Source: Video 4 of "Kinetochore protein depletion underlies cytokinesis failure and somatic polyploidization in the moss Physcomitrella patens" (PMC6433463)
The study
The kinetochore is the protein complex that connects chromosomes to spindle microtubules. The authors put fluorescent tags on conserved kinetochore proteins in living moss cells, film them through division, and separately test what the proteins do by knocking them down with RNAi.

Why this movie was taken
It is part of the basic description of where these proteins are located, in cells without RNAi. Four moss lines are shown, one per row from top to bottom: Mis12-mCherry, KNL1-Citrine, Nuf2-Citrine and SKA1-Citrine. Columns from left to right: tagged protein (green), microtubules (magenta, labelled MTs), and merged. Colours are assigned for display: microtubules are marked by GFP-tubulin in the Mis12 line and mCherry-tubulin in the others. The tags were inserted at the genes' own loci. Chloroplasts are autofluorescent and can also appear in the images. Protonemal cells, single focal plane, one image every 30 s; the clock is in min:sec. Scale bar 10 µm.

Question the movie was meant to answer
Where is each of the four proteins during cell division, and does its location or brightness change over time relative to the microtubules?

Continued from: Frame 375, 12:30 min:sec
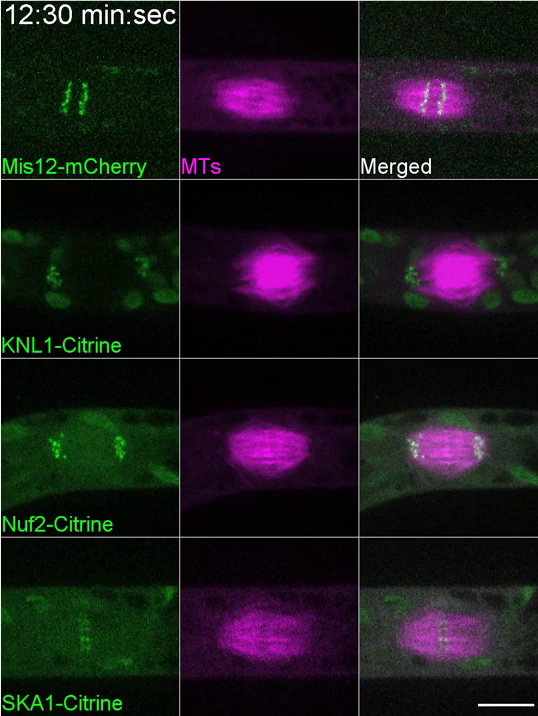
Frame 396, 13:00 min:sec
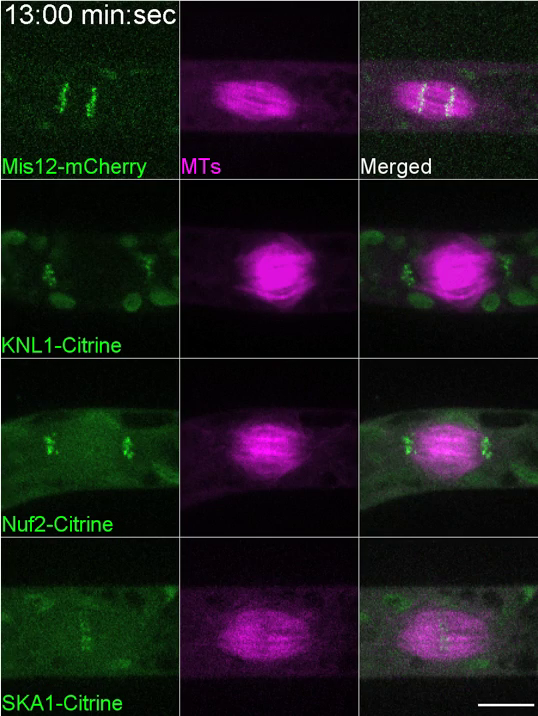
The Nuf2 cell passes from anaphase A into late anaphase, as its sister kinetochores move beyond the dense microtubule array. The sets go from about 11 to 14 µm apart and compact into tight clumps, while the array's polar ends recede and its central bundles brighten. Kinetochore fibres have probably depolymerised as tubulin moves into midzone microtubules. Nuf2 stays bright even so, which suggests that dense kinetochore fibres are not needed to retain it.

The KNL1 cell is slightly ahead. Its sets slow, reaching about 18 µm apart, and the tapering polar bundles shorten around a rounder core, as expected of an early phragmoplast. KNL1 is no dimmer than at 12:30, which argues against rapid loss.

Mis12 sisters widen from about 3 to 5 µm while the spindle lengthens only about 1 µm, so anaphase A dominates. Mis12 remains on both straight sets as the spindle tilts. SKA1 still marks a faint metaphase plate.

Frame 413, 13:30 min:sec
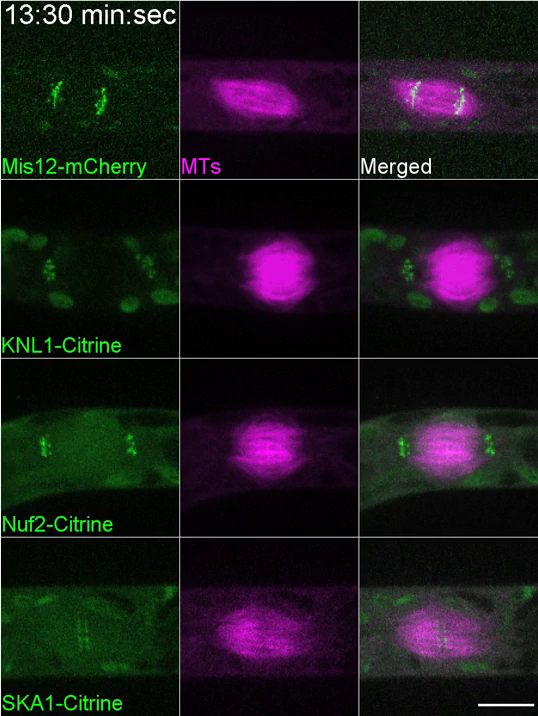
The Mis12 cell is in full anaphase A, its sister sets moving from about 5 to 8.5 µm apart while the spindle lengthens by only about 1 µm. Each set therefore travels roughly 3.4 µm/min, within the range of the KNL1 cell, and shortening kinetochore fibres probably supply most of that. Mis12 stays on both sets, which now bend slightly, perhaps because chromosomes converge on the poles at different angles.

The KNL1 sets have essentially stopped, about 18 µm apart, and their puncta look less tightly packed. Poleward transport is probably over, yet KNL1 remains. The Nuf2 sets are slowing but still move outward, from about 14 to nearly 16 µm, with Nuf2 bright. They do so beyond the dense array, so few kinetochore microtubules are visible to account for this movement. Polar microtubules keep retracting around the dense KNL1 core, consistent with phragmoplast assembly.

SKA1 now resolves into two thin, parallel columns a little over 1 µm apart. This strengthens its placement on both sisters, but the gap could be metaphase stretch or the start of separation.

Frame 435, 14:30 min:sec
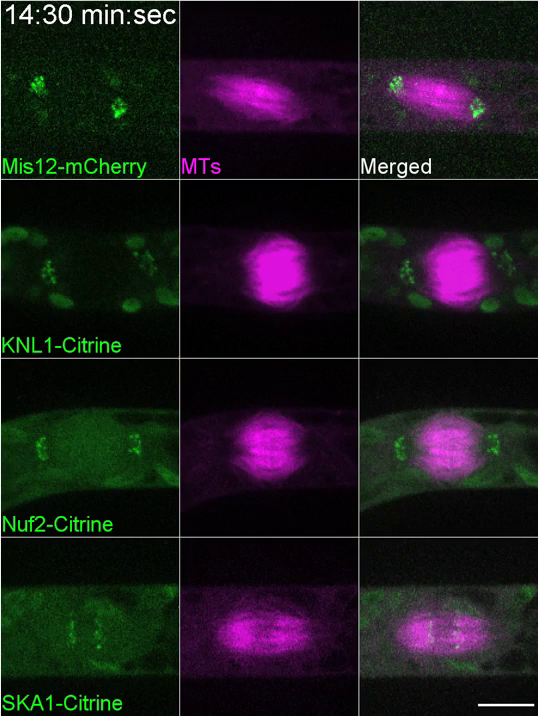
The SKA1 cell is now in anaphase, so its gap at 13:30 was the last of metaphase or the very start of separation. Its sister columns reach roughly 3 µm apart by 14:00 and nearly 5 µm by 14:30, while the spindle lengthens only slightly. SKA1 travels on both sets without an obvious surge, so like the other three proteins it stays on kinetochores after sister release. Tubulin is densest poleward of the sets, with sparser bundles crossing between them, probably kinetochore fibres and interpolar microtubules respectively.

The Mis12 sets move from nearly 9 to almost 16 µm apart and bunch into compact, undimmed clusters at the spindle ends, as the polar microtubules fade and central bundles brighten. That repeats the KNL1 and Nuf2 sequence.

In those two cells, the midzone arrays broaden toward the side walls and lose more of their polar ends, consistent with early phragmoplast growth. Nuf2 creeps outward to about 17 µm and is dimmer but still punctate; KNL1 persists. Cytoplasmic Nuf2 does not dim, which favours partial loss or focus over bleaching.

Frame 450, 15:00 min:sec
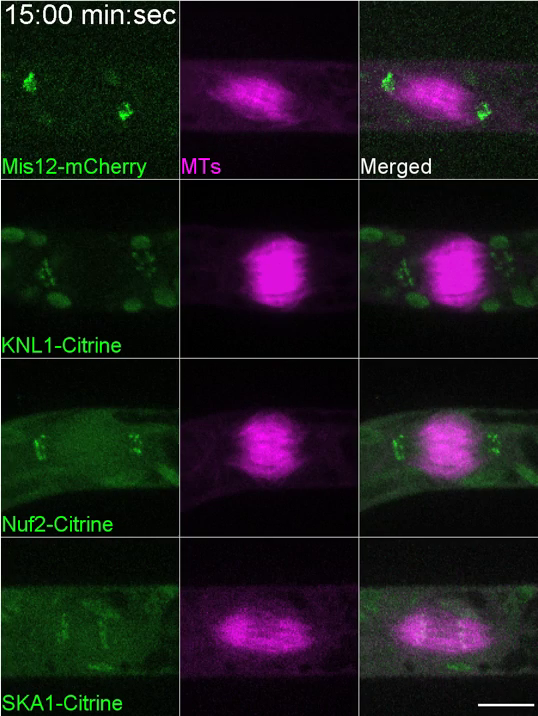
The Mis12 cell finishes poleward transport and enters late anaphase, its sister sets moving from nearly 16 to 18.5 µm apart. They leave the dense array behind as its tapered ends fade, so the last travel again comes as polar microtubules disassemble. Mis12 stays bright in both compact clusters.

The SKA1 cell is in anaphase A: its columns widen from about 5 to 7 µm while the spindle lengthens by no more than about 1 µm. Each set moves roughly 2 µm/min, somewhat slower than in the Mis12 or KNL1 cells, though one cell per line cannot tie this to the tag. SKA1 looks fainter and more diffuse but remains on both sets; its cytoplasmic pool is steady, so spreading out of focus or partial loss is likelier than bleaching.

KNL1 and Nuf2 sets barely move, at about 17–18 µm apart. KNL1 puncta on one side spread into a looser, rounded group, probably as chromosomes relax into a daughter nucleus. Its midzone array stays short and broad, consistent with a maturing phragmoplast.

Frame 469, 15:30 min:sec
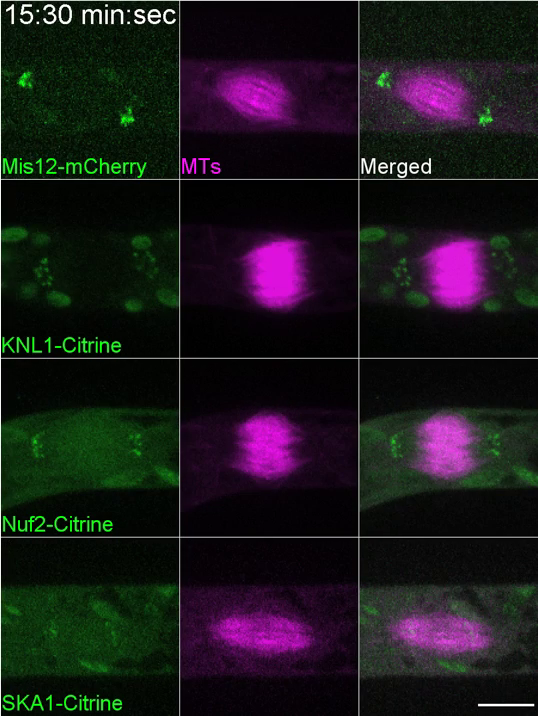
The SKA1 cell is in rapid anaphase A, its sister sets moving from about 7 to 10.5 µm apart while the spindle lengthens by less than 1 µm. Each set travels a little over 3 µm/min, so the slower pace at 15:00 was not sustained and gives no reason to suspect the tag. Tubulin evens out as the dense polar regions lose their prominence and the midzone fills, probably because kinetochore fibres shorten while interpolar bundles persist or grow. SKA1 is now only just visible above its cytoplasmic pool, which has not dimmed. Partial release is possible, but focus or scattering of kinetochores could produce the same result.

The Mis12 sets creep from about 18.5 to nearly 20 µm apart, still bright, while their midzone array broadens into distinct bundles. KNL1 puncta on one side loosen into a rounder group, supporting early daughter-nucleus re-formation. The KNL1 and Nuf2 midzone arrays continue flattening toward a phragmoplast, with both proteins dimmer than in early anaphase but still punctate.

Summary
Moss protonemal cells built a spindle without centrosomes, and kinetochores linked their chromosomes to its microtubules. Until 02:00 the nuclei were closed: KNL1 and some Mis12 formed puncta inside, while Nuf2 and SKA1 were excluded and marked the nuclear rim. The envelope opened by 02:30. Microtubules then invaded, densest on one side at first, probably the apical cap known from moss prophase (PMC9072379). Kinetochores gathered (03:30) and aligned by about 05:00–06:00, before the two half-spindles became equal at about 07:00–08:00. During metaphase, sister kinetochores resolved into paired columns just under 1 µm apart, probably under tension.

Sisters separated at about 10:00–10:30 (KNL1, Nuf2), 12:00–12:30 (Mis12) and 14:00 (SKA1), roughly 8–12 min after breakdown. Sets moved at about 3–4 µm/min each at their fastest while spindles lengthened little, so shortening kinetochore fibres probably did most of the work. In the Mis12, KNL1 and Nuf2 cells, polar microtubules then faded and central bundles flattened or broadened, consistent with early phragmoplast assembly. Cell plate formation was not seen, and the SKA1 cell was still in anaphase at 15:30.

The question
The movie answers location clearly and brightness partly. All four proteins sit at the spindle midplane in metaphase (08:30) and move with the separating sisters (12:30, 14:30, 15:30). They differ beforehand: KNL1 is punctate in the closed nucleus (00:00), Mis12 probably so by 01:30. Nuf2 and SKA1 accumulate at kinetochore-like sites only after breakdown, by about 04:30 and 05:00. Nuf2 shows the clearest brightness change: it peaks around 04:00–04:30, halves by 07:30 and then holds, while KNL1 on the plate stays level and the surrounding Nuf2 pool barely changes, so bleaching is unlikely. Mis12 gains signal until the plate forms. SKA1 shows no clear surge at alignment or anaphase. In late anaphase Mis12 stays bright, whereas KNL1 and Nuf2 dim but persist beyond the dense array, and SKA1 is barely detectable by 15:30. Diffuse Nuf2 also stays above its cytoplasmic level around the spindle and midzone. One focal plane, different tags and one cell per line prevent firm conclusions about amounts or protein order; CENP-A and CENP-C cells filmed the same way also gain in-plane signal as kinetochores gather and lose it late.

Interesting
1. Nuf2 coats the nuclear rim before breakdown, then the rim contracts into a bracket with about twice the signal. The rim and the rise are clear; whether rim Nuf2 is stored for kinetochores, or bound to perinuclear microtubules, is a guess. Depolymerising microtubules with oryzalin, alongside an envelope marker, would separate the two, and a photoconvertible Nuf2 would show whether the rim pool reaches kinetochores. Three-dimensional imaging would show whether the later halving is release or movement out of focus.

2. KNL1 puncta line one side of the prophase nucleus, facing the denser microtubules. Centromeres may keep their arrangement from the previous anaphase, or microtubules may position them through the envelope. Confidence is only moderate: the Mis12 cell had a spot on the other side, and in a CENP-C cell filmed the same way centromeres also lie along a flank of the nucleus. Three-dimensional imaging from one division to the next, with and without oryzalin, would test this.

3. Kinetochore sets finish beyond the dense microtubule array, about 17–20 µm apart around an array 8–10 µm long, with Mis12, KNL1 and Nuf2 still attached. Retention may not need dense kinetochore fibres, and another force might complete the movement. The position is clear; the mechanism is uncertain because sparse microtubules could be missed. More sensitive tubulin imaging, and acute oryzalin or actin inhibition in late anaphase, would help.

